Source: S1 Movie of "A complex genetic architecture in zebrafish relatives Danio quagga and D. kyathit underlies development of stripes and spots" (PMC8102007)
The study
The authors compare two sister species of fish closely related to zebrafish, Danio quagga and D. kyathit, whose adult pigment patterns differ. They image pigment cells during development, measure patterns, and use hybrid crosses to map the genetics of the difference.

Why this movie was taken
It documents the development of the adult pattern from larval to late juvenile stages. One representative living, anaesthetised fish per species was imaged repeatedly (daily) over 30 days; the file has 31 frames. Top panel: D. quagga; bottom panel: D. kyathit, as labelled. Images are colour brightfield views of the flank, aligned to corresponding regions and rescaled to control for overall growth, so apparent size does not show growth. There is no fluorescent marker. Melanophores are black; fish were treated with epinephrine before imaging, which contracts pigment towards cell centres, so they often look like compact dots. Xanthophores carry yellow-orange pigment; iridophores are reflective or iridescent. No clock or scale bar is seen in the supplied frames.

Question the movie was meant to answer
How do the numbers, positions and arrangement of the pigment cell types change over time in each species, and do the species differ?

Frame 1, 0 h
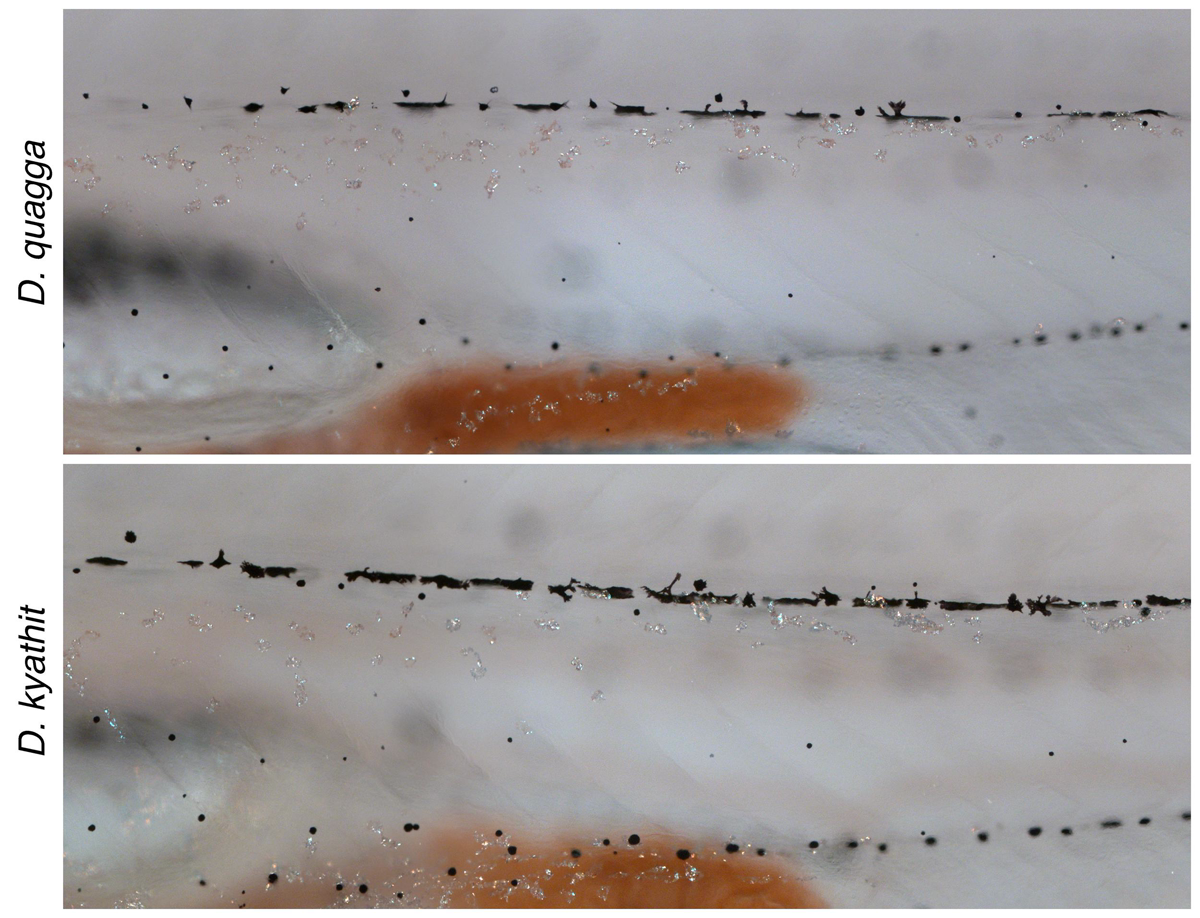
The flank skin of both fish is near the start of the larval-to-adult pigment transition, with iridophores beginning an adult interstripe while most black cells still follow a larval layout. Three neural crest-derived cell types build the pattern: black melanophores, yellow-orange xanthophores and reflective iridophores. In zebrafish, adult melanophores and iridophores arise largely from post-embryonic progenitors associated with peripheral nerves [PMC3098192], whereas most adult xanthophores descend from larval ones that lose their pigment and later regain it [PMC6588384]. Iridophores are the first adult cells to settle, near the horizontal myoseptum [PMC3667786], and interactions among all three types then sort melanophores into stripes and xanthophores into interstripes. The daily series asks where this process diverges between the sister species, *D. quagga* being described as striped and *D. kyathit* as more spotted or broken.

Here, melanophores line the horizontal myoseptum and the ventral edge of the myotomes, which are typical larval positions. The myoseptal cells remain elongated despite epinephrine, probably because they are confined between muscle blocks. This row is heavier and more continuous in *D. kyathit*. Small, scattered melanophores between the rows could be early adult cells. In both fish, sparse iridophore clusters lie just ventral to the myoseptum, where the first interstripe would be expected. Xanthophore pigment is not evident; the deep orange mass is probably food-filled gut.

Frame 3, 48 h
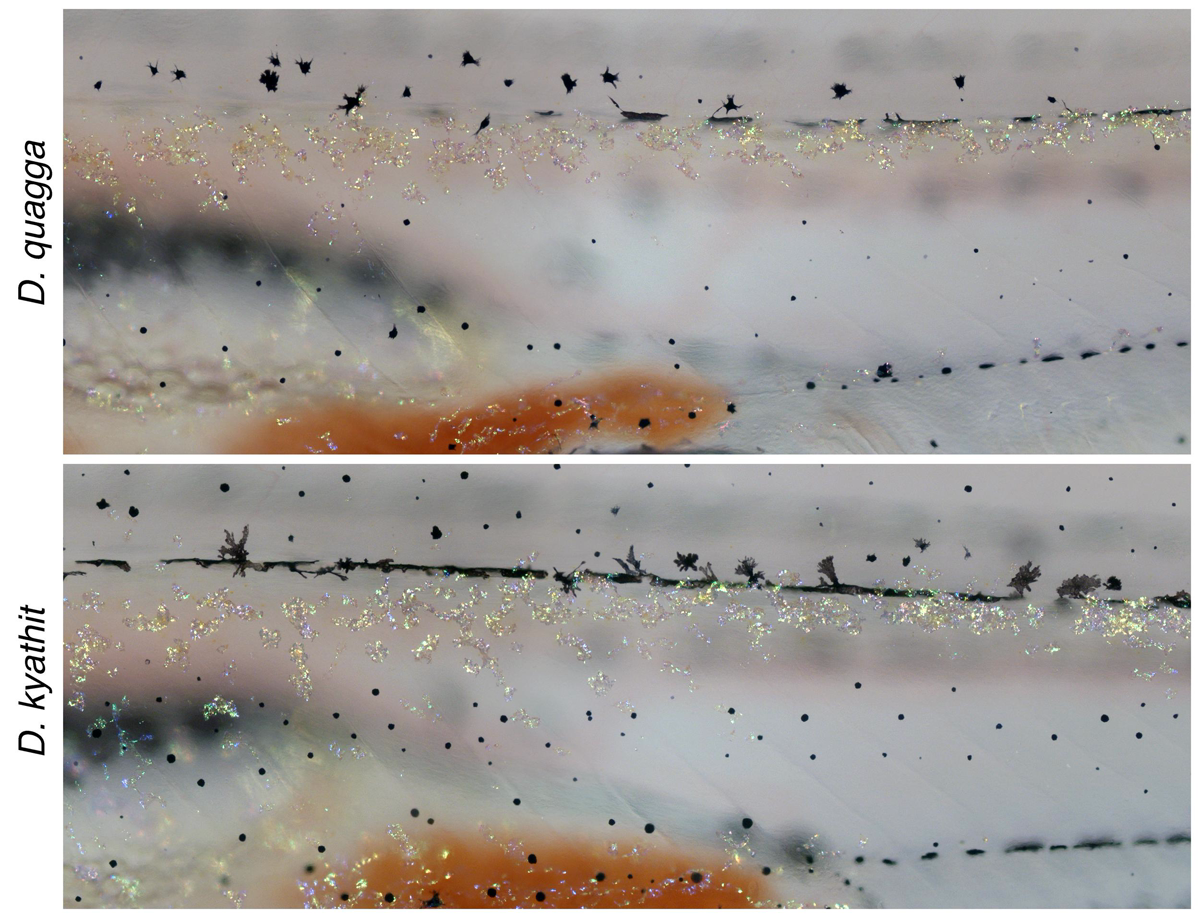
Both fish are now building the first interstripe while melanophores begin to take up positions outside the larval rows. Iridophores fill in a patchy band just ventral to the myoseptum, already denser at 24 h. Angle-dependent glints affect their brightness, but the patches also cover more skin. Tiny orange specks, many clear of any iridophore, are scattered around the myoseptum in both fish at 24 h and are fainter at 48 h. They are probably larval xanthophores; in zebrafish such cells lose their pigment before rejoining the adult pattern [PMC6588384], although lighting also varies here.

The melanophores diverge. In *D. quagga*, the anterior myoseptal row thins as spiky, stellate cells appear dorsal to it, mostly between 24 and 48 h. One cell whose process touches the row at 24 h lies clear of it at 48 h, so larval melanophores are probably leaving the myoseptum, perhaps in response to the iridophores; daily sampling cannot exclude some loss and replacement. In *D. kyathit*, the row persists, with some branched cells extending dorsally, while many small, round melanophores appear dorsally and across the ventral myotome. These dispersed cells are probably newly differentiated adult melanophores, more numerous than in *D. quagga*. Neither fish has a recognizable adult stripe yet.

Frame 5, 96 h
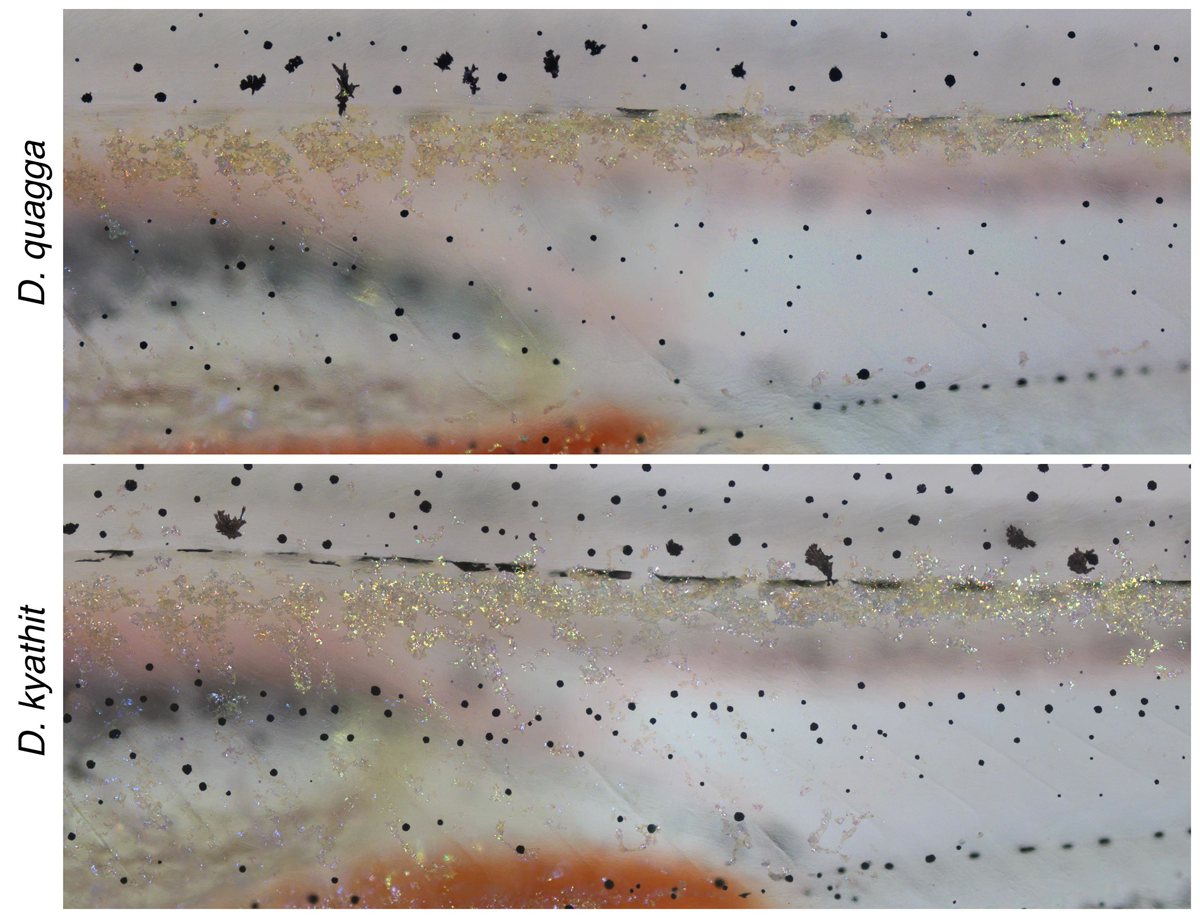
Both fish are now adding adult melanophores quickly while the iridophores consolidate the first interstripe. In *D. quagga*, small round melanophores change little until 72 h, then multiply dorsally and across the ventral myotome, so that the total about doubles by 96 h. So many new cells in a day suggests a wave of differentiation, probably from progenitors that were already in place and became visible as they made melanin. *D. kyathit* adds them more steadily and still has more. In both, they largely avoid the iridophore band, an early sign of stripe territories on either side.

*D. quagga* iridophores now form a fairly compact, nearly continuous band anteriorly, whereas those of *D. kyathit* are looser, trailing ventrally and spreading dorsally past the myoseptum. A yellow-orange film lies between the iridophores at 96 h, when their glints are weak, so it is probably early xanthophore pigment rather than reflection.

The *D. kyathit* myoseptal row has thinned into separate elongated fragments, most of them still in place, while *D. quagga*'s survives mainly posteriorly. One branched cell touching the *D. kyathit* row at 48 h lies clear of it by 72 h, supporting dorsal exit.

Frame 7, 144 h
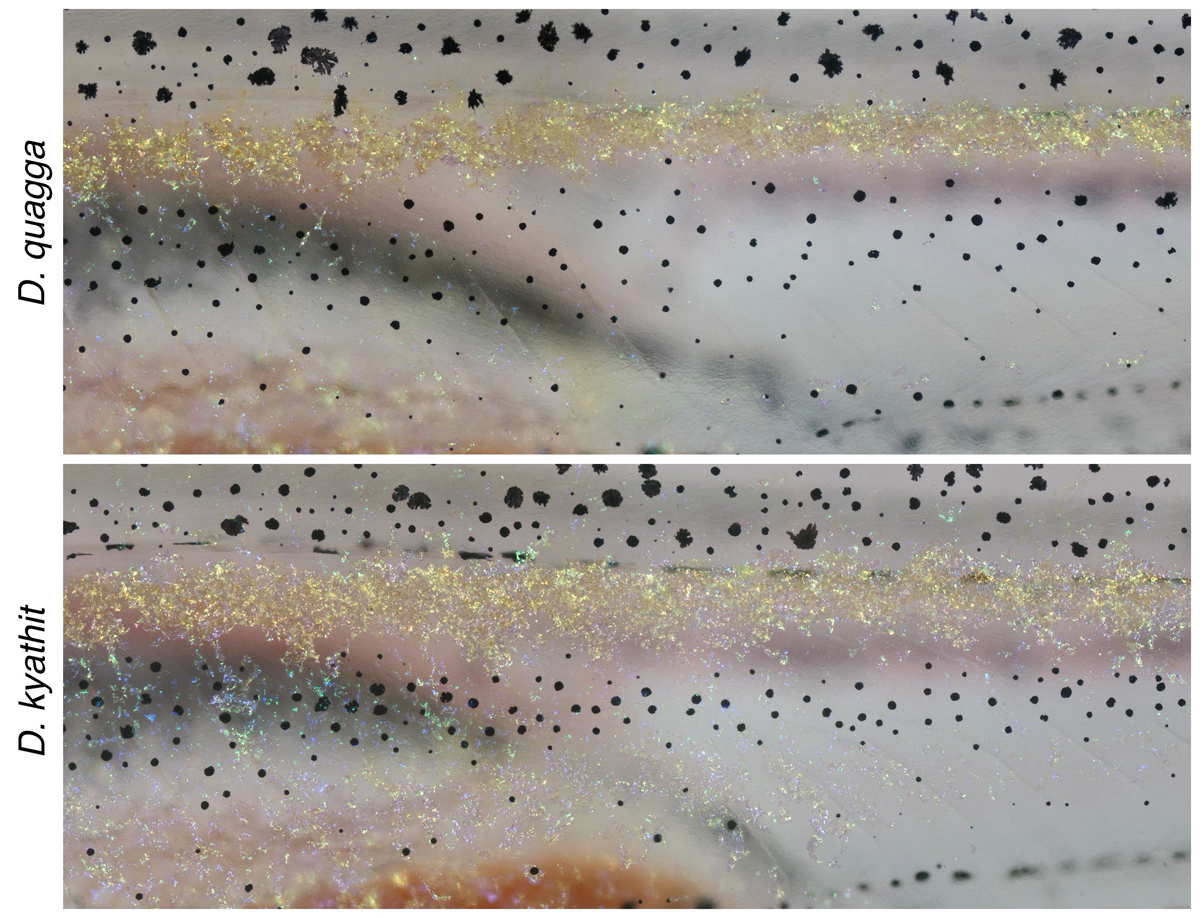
Both fish are now closing the first interstripe and filling the flanking melanophore territories. Iridophores turn the patchy band into an almost continuous sheet, *D. quagga*'s still narrower with cleaner edges. Small orange spots begin to stand out from the yellow film between the iridophores at 120 h in both fish, so xanthophores are probably repigmenting within the band; stronger glints partly mask them at 144 h and make the golden cast itself a poor guide.

Melanophores grow more numerous. Many dorsal cells also form larger black patches, mainly by 120 h in *D. kyathit* and at 144 h in *D. quagga*. Their ragged outlines suggest incomplete epinephrine-driven aggregation, so size here is weak evidence for melanin build-up. Ventrally, *D. kyathit* cells form a belt several cells deep, set apart from the interstripe, the likely first ventral stripe; *D. quagga* cells are spread more widely. Thus *D. kyathit* is not simply less organized at this stage.

Sparse iridophores, many bluish, spread through the ventral flank, especially in *D. kyathit*. They resemble zebrafish's loose stripe iridophores, which coexist with melanophores. Elongated fragments of the *D. kyathit* myoseptal row persist, while *D. quagga*'s is nearly gone or hidden beneath iridophores.

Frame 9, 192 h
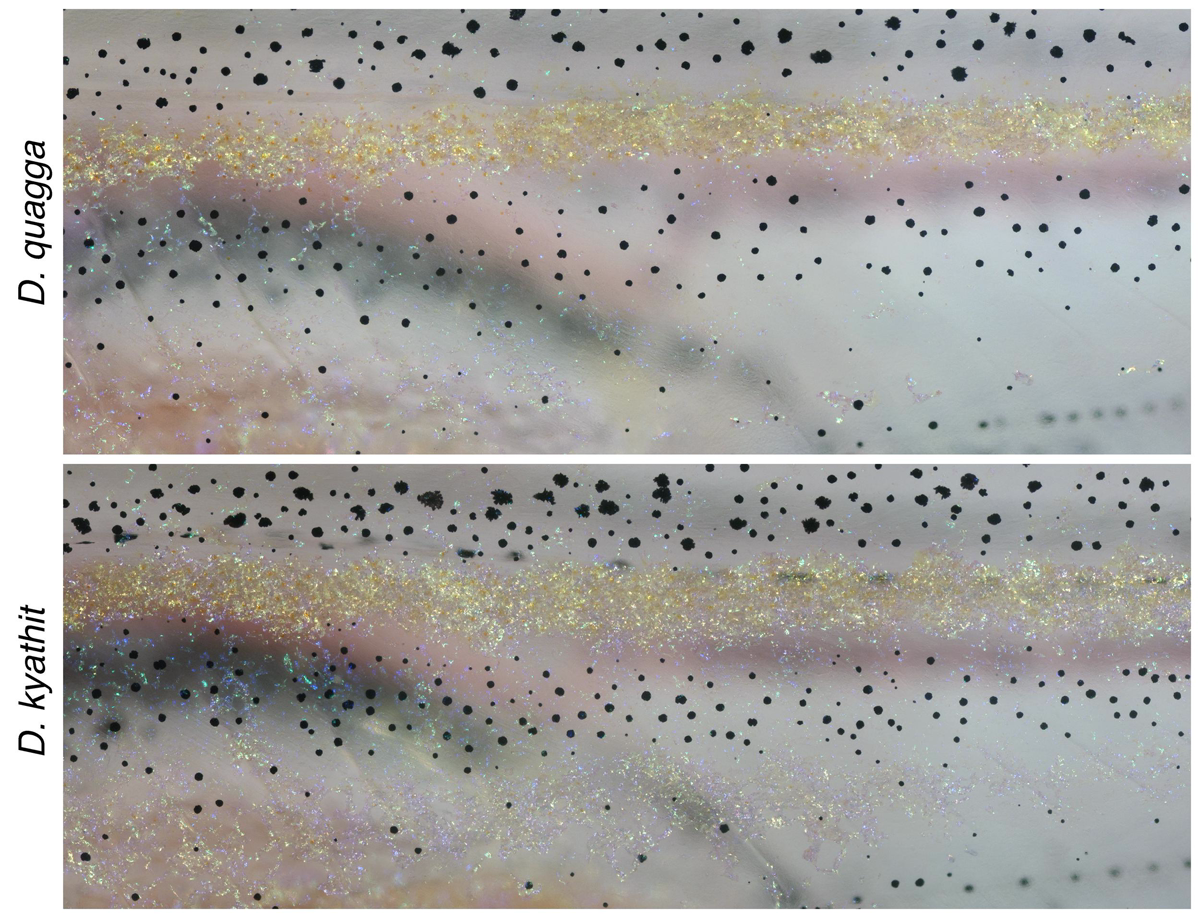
Xanthophores are now becoming more distinct in the first interstripe as the iridophores beneath them form a more even sheet. In *D. quagga*, discrete orange-yellow spots stand out among the reflective cells by 168 h and are clearer at 192 h, most obviously anteriorly. They fit xanthophores accumulating carotenoid, which in zebrafish is what makes adult xanthophores visible [PMC6588384], and make reflection alone an unlikely explanation. *D. kyathit* gains a finer orange speckling, and its ragged ventral iridophore streamers become less prominent, leaving a cleaner edge.

*D. kyathit* continues adding melanophores dorsally and along its ventral belt, including small, probably new cells near the interstripe. *D. quagga*'s ventral cells remain sparser. Loose iridophores become more widespread on its belly, while in *D. kyathit* they extend farther posteriorly below the melanophore belt, perhaps foreshadowing another interstripe. The elongated *D. kyathit* myoseptal cells shrink or blur further.

*D. quagga*'s large, ragged dorsal melanophores nearly all become compact between 144 and 168 h. So fast a change fits pigment aggregating fully under epinephrine rather than loss of cells or melanin.

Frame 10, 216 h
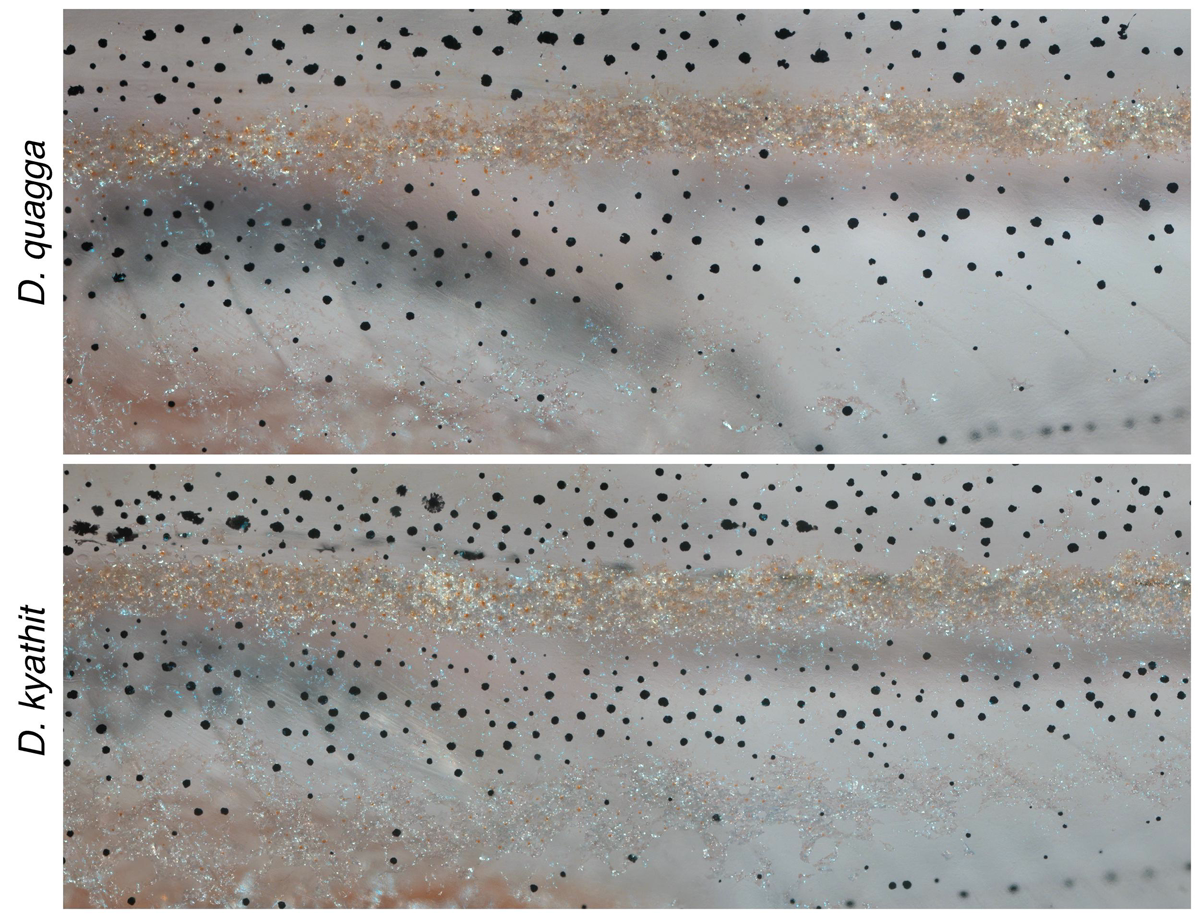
Xanthophores continue to colour the first interstripe, now as distinct orange spots in *D. kyathit* too. These spots persist while the golden sheen fades across both fish, probably with a lighting change, so they mark pigment rather than iridophore reflection.

*D. kyathit* keeps adding melanophores, with more small, probably new cells just ventral to the interstripe and posteriorly along the belt. *D. quagga*'s ventral population changes little and stays sparser. One large *D. quagga* melanophore now sits at the interstripe's ventral edge. A cell of similar size lay about one cell spacing farther ventrally the day before and is gone from there, while its small neighbour remains, so this cell probably migrated dorsally.

Below *D. kyathit*'s melanophore belt, loose iridophores form a broader, more connected network that now holds scattered orange spots, probably xanthophores, which strengthens the case for a second ventral interstripe. *D. quagga* shows only patches of iridophores there. Lighting may reveal some existing cells, so the apparent spread is not all growth.

Many ragged dorsal *D. kyathit* melanophores are now compact, consistent with fuller epinephrine-driven aggregation rather than cell shrinkage.

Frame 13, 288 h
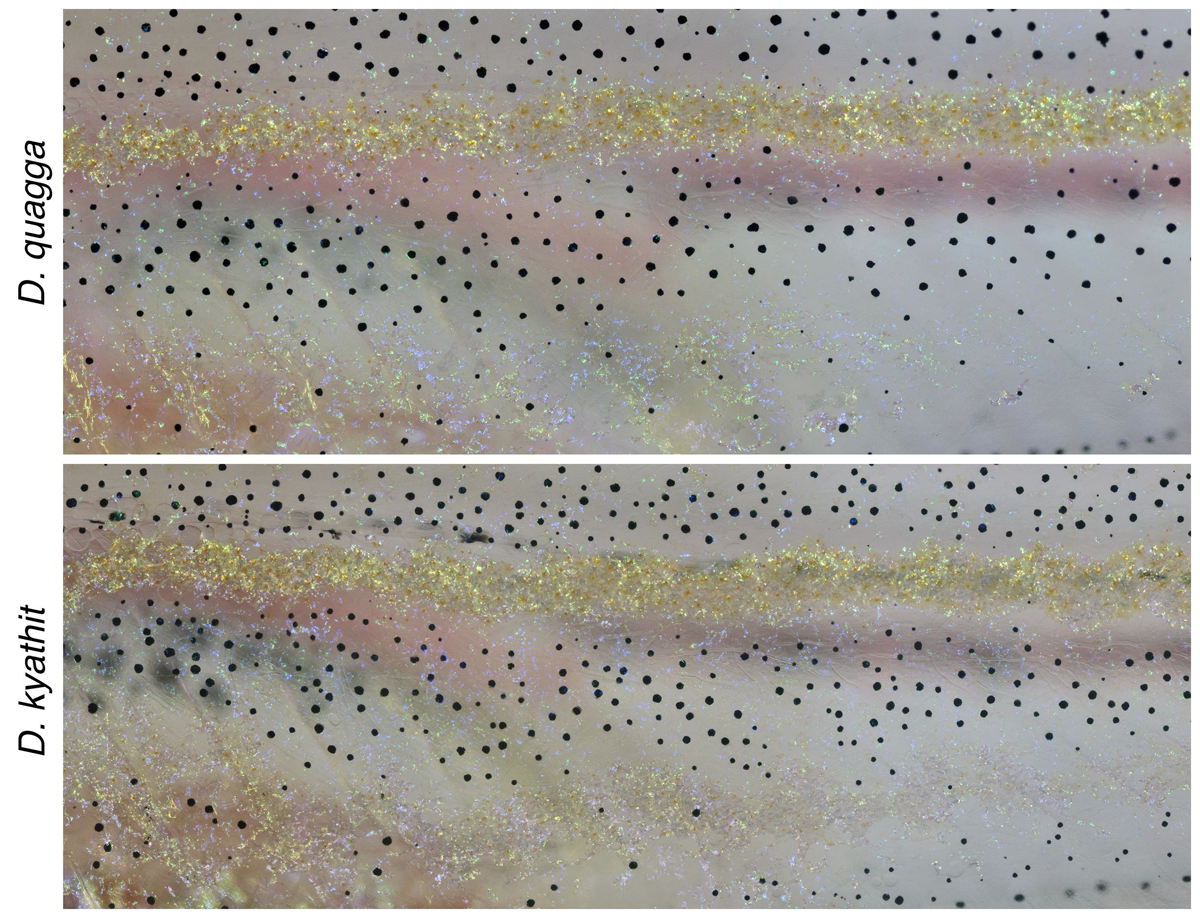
Both fish are now thickening their stripe territories with new melanophores. In *D. quagga*, the ventral population that lagged at 216 h begins to catch up: small, probably newly differentiated cells fill gaps among the larger ones anteriorly, and others appear just below the interstripe at mid-flank. The large cell at its ventral edge holds its place, so it settled after its move.

*D. kyathit* adds small melanophores dorsally along the interstripe margin and, by 288 h, posteriorly below the loose iridophore network. That network reaches farther toward the tail by 240 h, and its orange spots are clearer. Melanophores on both sides fit a second ventral interstripe with another stripe starting beneath it. *D. quagga* has only scattered melanophores and loose iridophores there, but the iridophores look more widespread and the first few orange spots appear on the anterior belly by 240 h, so its second interstripe starts about a day later and more sparsely.

Dorsal *D. quagga* melanophores are broad at 240–264 h but compact at 288 h, again reflecting variable epinephrine-driven aggregation. The abrupt yellowing at 264 h also affects belly iridophores in both fish, so it probably reflects illumination or colour balance; distinct orange spots still mark xanthophores.

